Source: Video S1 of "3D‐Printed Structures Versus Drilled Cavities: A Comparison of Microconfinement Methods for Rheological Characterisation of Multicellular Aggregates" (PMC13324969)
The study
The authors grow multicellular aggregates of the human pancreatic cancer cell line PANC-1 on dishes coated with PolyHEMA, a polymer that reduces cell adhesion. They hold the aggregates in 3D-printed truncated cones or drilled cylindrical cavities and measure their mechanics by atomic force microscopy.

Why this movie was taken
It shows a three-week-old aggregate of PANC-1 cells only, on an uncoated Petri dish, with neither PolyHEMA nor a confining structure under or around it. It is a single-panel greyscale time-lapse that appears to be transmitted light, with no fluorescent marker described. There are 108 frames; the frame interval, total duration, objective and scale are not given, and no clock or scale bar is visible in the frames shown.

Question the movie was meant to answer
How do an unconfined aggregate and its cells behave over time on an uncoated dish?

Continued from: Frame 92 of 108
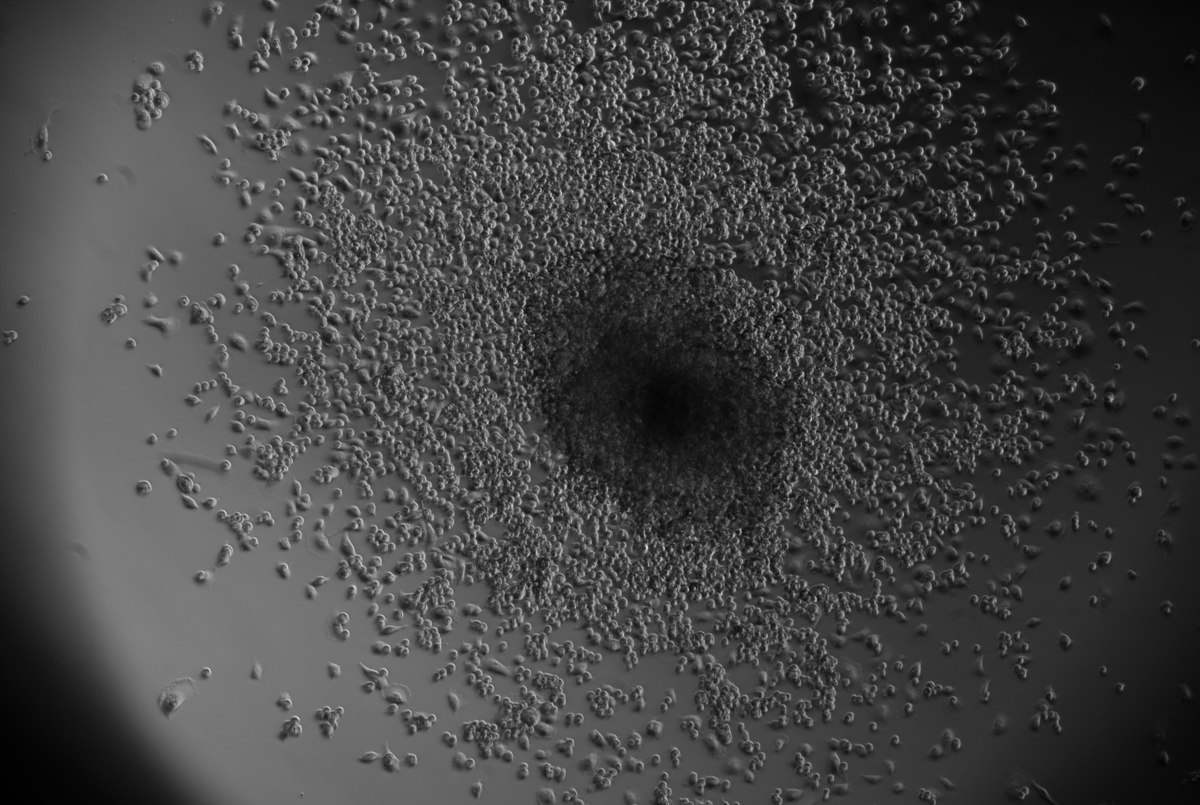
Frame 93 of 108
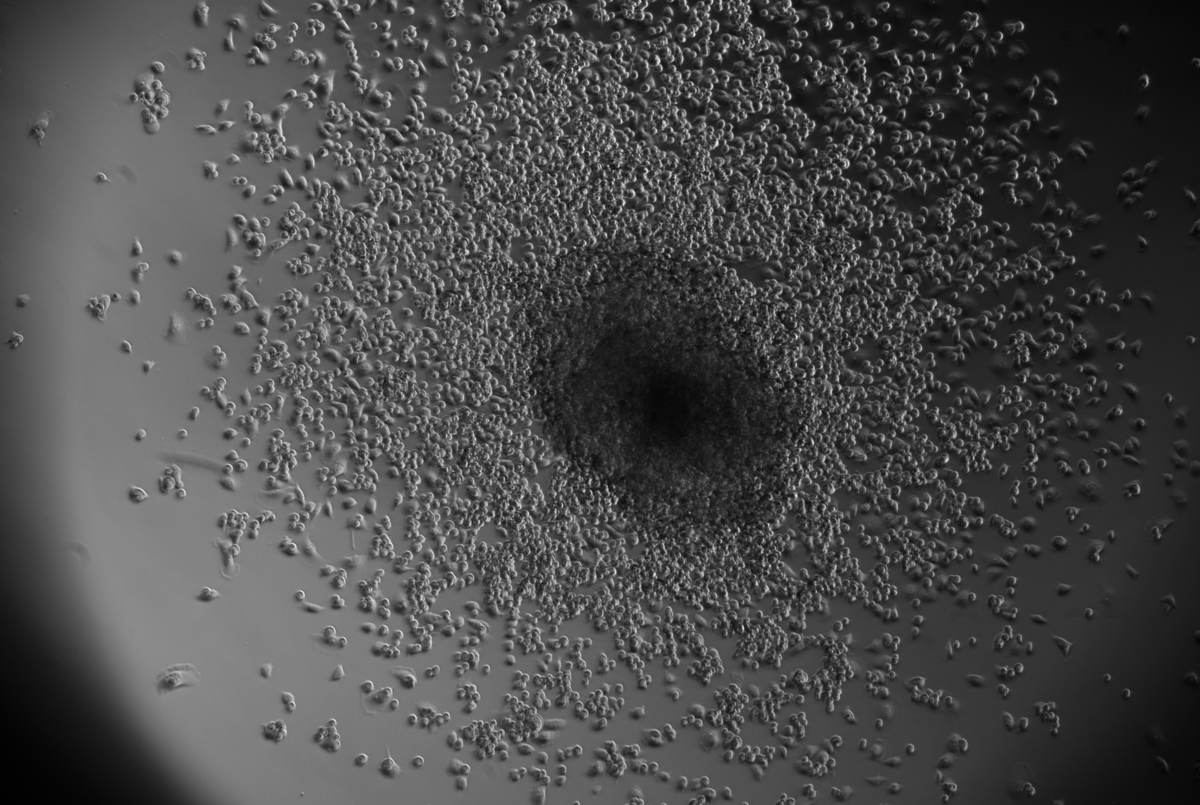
The outer PANC-1 cells repolarise over this step while the core and overall spread stay nearly unchanged. The broad cell beyond the lower-left rim carries through the turn it had begun. Its thin sheet, which faced back toward the aggregate, is now a wide crescent along one side, and the body has shifted toward it, roughly along the rim and slightly inward. A new lamellipodium probably set the new heading, with integrin adhesions giving it traction, so its outward run has ended for now.

Nearer the rim, an elongated cell below a small clump now spreads a clear fan at its outward end while the clump draws together close by, a likely case of a cell pulling outward while still tethered. A round neighbour becomes angular, and farther up the margin a narrow cell probably flattens into a broad one. The branched cell beyond the far-left cluster goes the other way, shortening with little travel. Anchorage is therefore being gained and lost cell by cell, with no coordinated front.

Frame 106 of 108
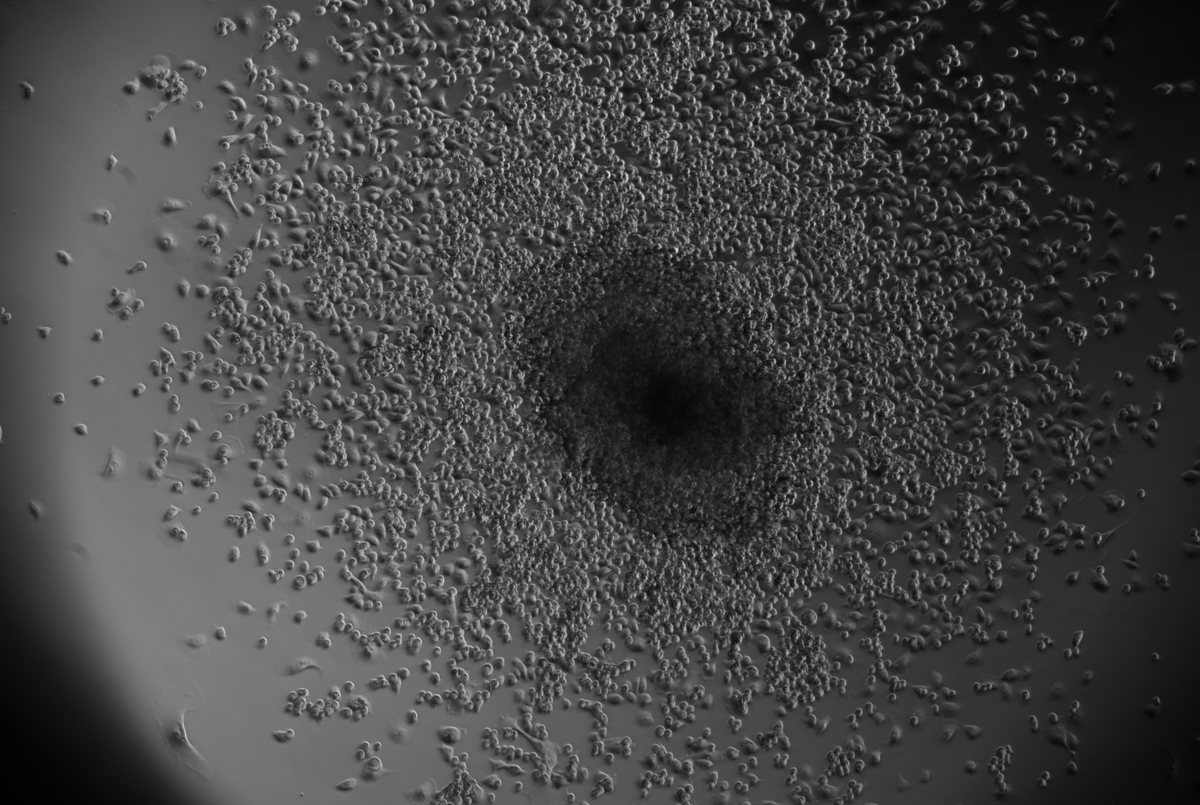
The aggregate is still dispersing near the end of the movie, with isolated PANC-1 cells now well beyond the left halo, where few stood before. They stand as singles or pairs, some rounded and others pointed or flattened, so cells leave individually and no continuous film leads the way; crawling and loose drift may both contribute. To the right, cells fill gaps and broaden the packed zone, while the core keeps nearly the same extent.

The broad cell beyond the lower-left rim makes no sustained progress. It turns through a half circle until its crescent faces the aggregate, then heads out again, alternating between compact and widely spread forms while wandering locally, and ends as a long, tailed crescent. Actin protrusion and actomyosin retraction are probably competing at different edges, so the new heading I inferred did not become a sustained run.

The far-left cluster loosens almost in place, with flattened and tailed cells at its border, and one of them spreads a large thin sheet. A broad, branched cell at the lower margin and an elongated one in the upper-right halo also appear anchored, but rounded cells still dominate.

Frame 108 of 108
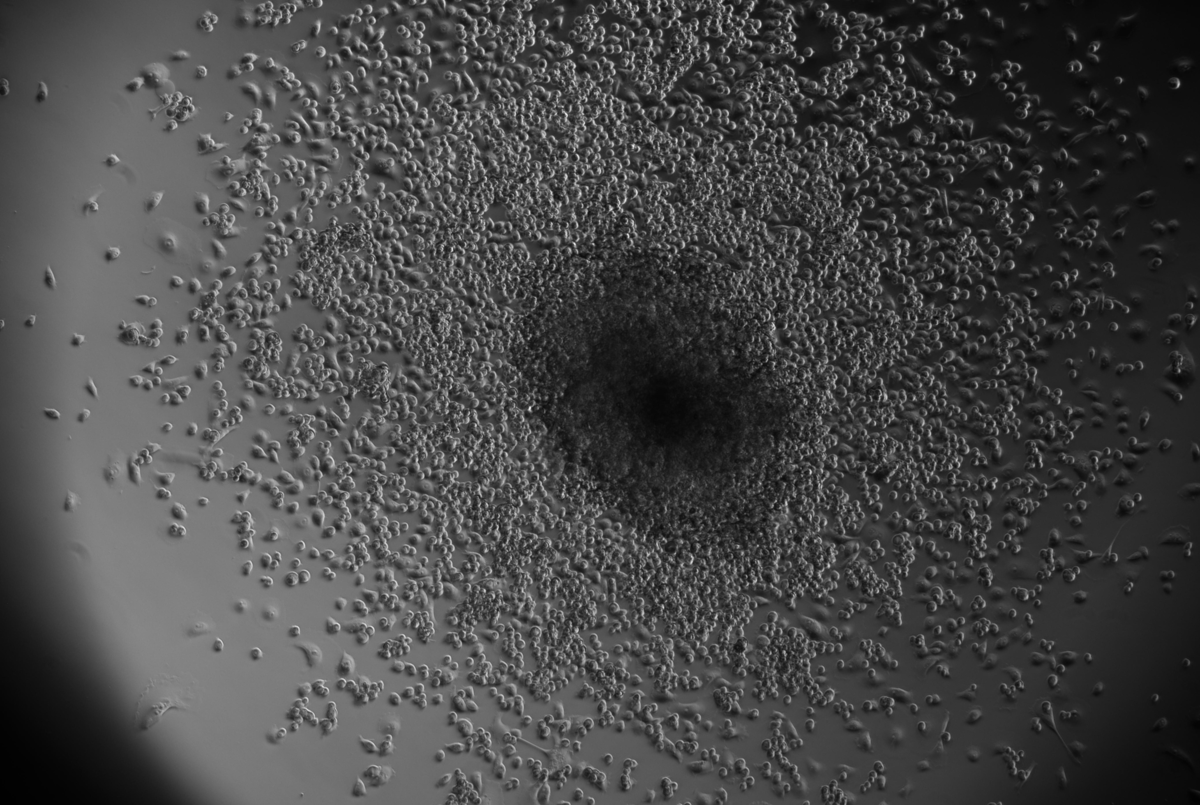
The aggregate is still dispersing when the movie ends, its core barely changed and its outer cells continuing to spread, retract and regrip. The broad cell beyond the lower-left rim gives up its long tail: the crescent shortens and a wide, thin fan reappears with limited net travel. Rear retraction by actomyosin and a new actin-driven sheet probably explain this. At the lower margin, a broad, branched cell draws into a thin, stretched form for one frame and is broad again in the last, still joined by a fine strand, so its spreading reverses within two steps. Narrow, strongly elongated cells appear in the upper-right halo. A fine process at the lower right persists throughout, so some anchorage is durable.

On an uncoated dish, then, this unconfined aggregate loses its compact form by scattering singles and small groups whose contacts break and remake, instead of spreading as a continuous film. Integrin-based grip competing with modest cadherin cohesion probably drives this, but neither was measured, and division or gravity may contribute. Rounded cells still dominate, though flattened cells are plainer and more numerous than early on, and no endpoint is reached.

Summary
The PANC-1 aggregate is a stack of weakly bound cells whose mutual adhesion, probably cadherin-based, competes with gravity and with a patchy, probably integrin-based grip on the dish. It starts as a compact, lobed mound (frame 1). By frame 10 its outer parts have loosened into a thin, gapped sheet of mostly round cells, and from about frames 12–14 a minority are spindle-shaped or broadly flattened with thin, probably actin-driven sheets. Cells cover new ground fastest over the first nine frames, then at less than half that pace to frame 108, still without stopping. The dark core shrinks only at first; after about frame 13 it neither shrinks nor lightens, and its outline widens slightly late on.

Contacts break and re-form throughout: a knob separates and is bridged again (frames 31–37), and a detached group divides behind a flattened leading cell (frames 32–35). Far-left fragments approach but part for good (frames 38–43), and their remainder splits again (frames 61–67). Single spread cells crawl furthest. One runs along the left rim for over 20 rounded-cell widths (frames 67–82). Another moves steadily outward (frames 73–91), turns by frame 92, then wanders. Isolated cells lie well beyond the left halo by frame 106. No frame interval is given, so true speeds cannot be calculated.

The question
Without confinement, the aggregate loses its compact form and disperses around a persistent core. Its cells leave singly and in small groups that split, rejoin and change shape; most look round, while a minority spread, crawl and retract. No continuous epithelial film forms. The companion movie, listed as a four-week-old aggregate, shows the same pattern around a darker core.

The movie answers the question clearly for overall behaviour (frames 1, 10, 31, 57, 108) and well for individual outlying cells (frames 14, 35, 58, 67–93). It does not show the mechanism: adhesion, force and division were not measured, and no PolyHEMA or confined comparison is included. Dispersal continues at the end and passes beyond the field, so neither its full extent nor an endpoint is known.

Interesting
1. Between frames 31 and 108 the number of halo cells that can be picked out more than doubles, while the core does not shrink and its centre lets through no more light. Simple emptying of the core would be expected to do one or the other. Cells could be dividing, packed layers around the core could be unstacking, or a dense core could lose cells without a visible change in light. The mismatch is clear, its cause is not. Confocal height measurements, nuclear counts and EdU labelling, with and without a division blocker, would separate these.

2. Most dispersed cells stay round to frame 108, although neighbours spread. Poor attachment to untreated plastic, rounded-cell motility, or persistent effects of three weeks in aggregate culture could explain this. I am confident of the mixture, though very thin sheets may be missed. Paxillin and actin imaging, gentle washing, and fibronectin-coated dishes would test it.

3. The longest runs I could follow were made by two single spread cells (frames 67–82 and 73–91), on different headings, while the far-left cluster reshaped but hardly travelled. Neighbours may restrain persistence, yet a detached group did travel behind a flattened leading cell (frames 31–37), so a cell that grips may be what a group needs. This rests on few cells. Tracking labelled nuclei, with and without E- or N-cadherin blockade, would test it.

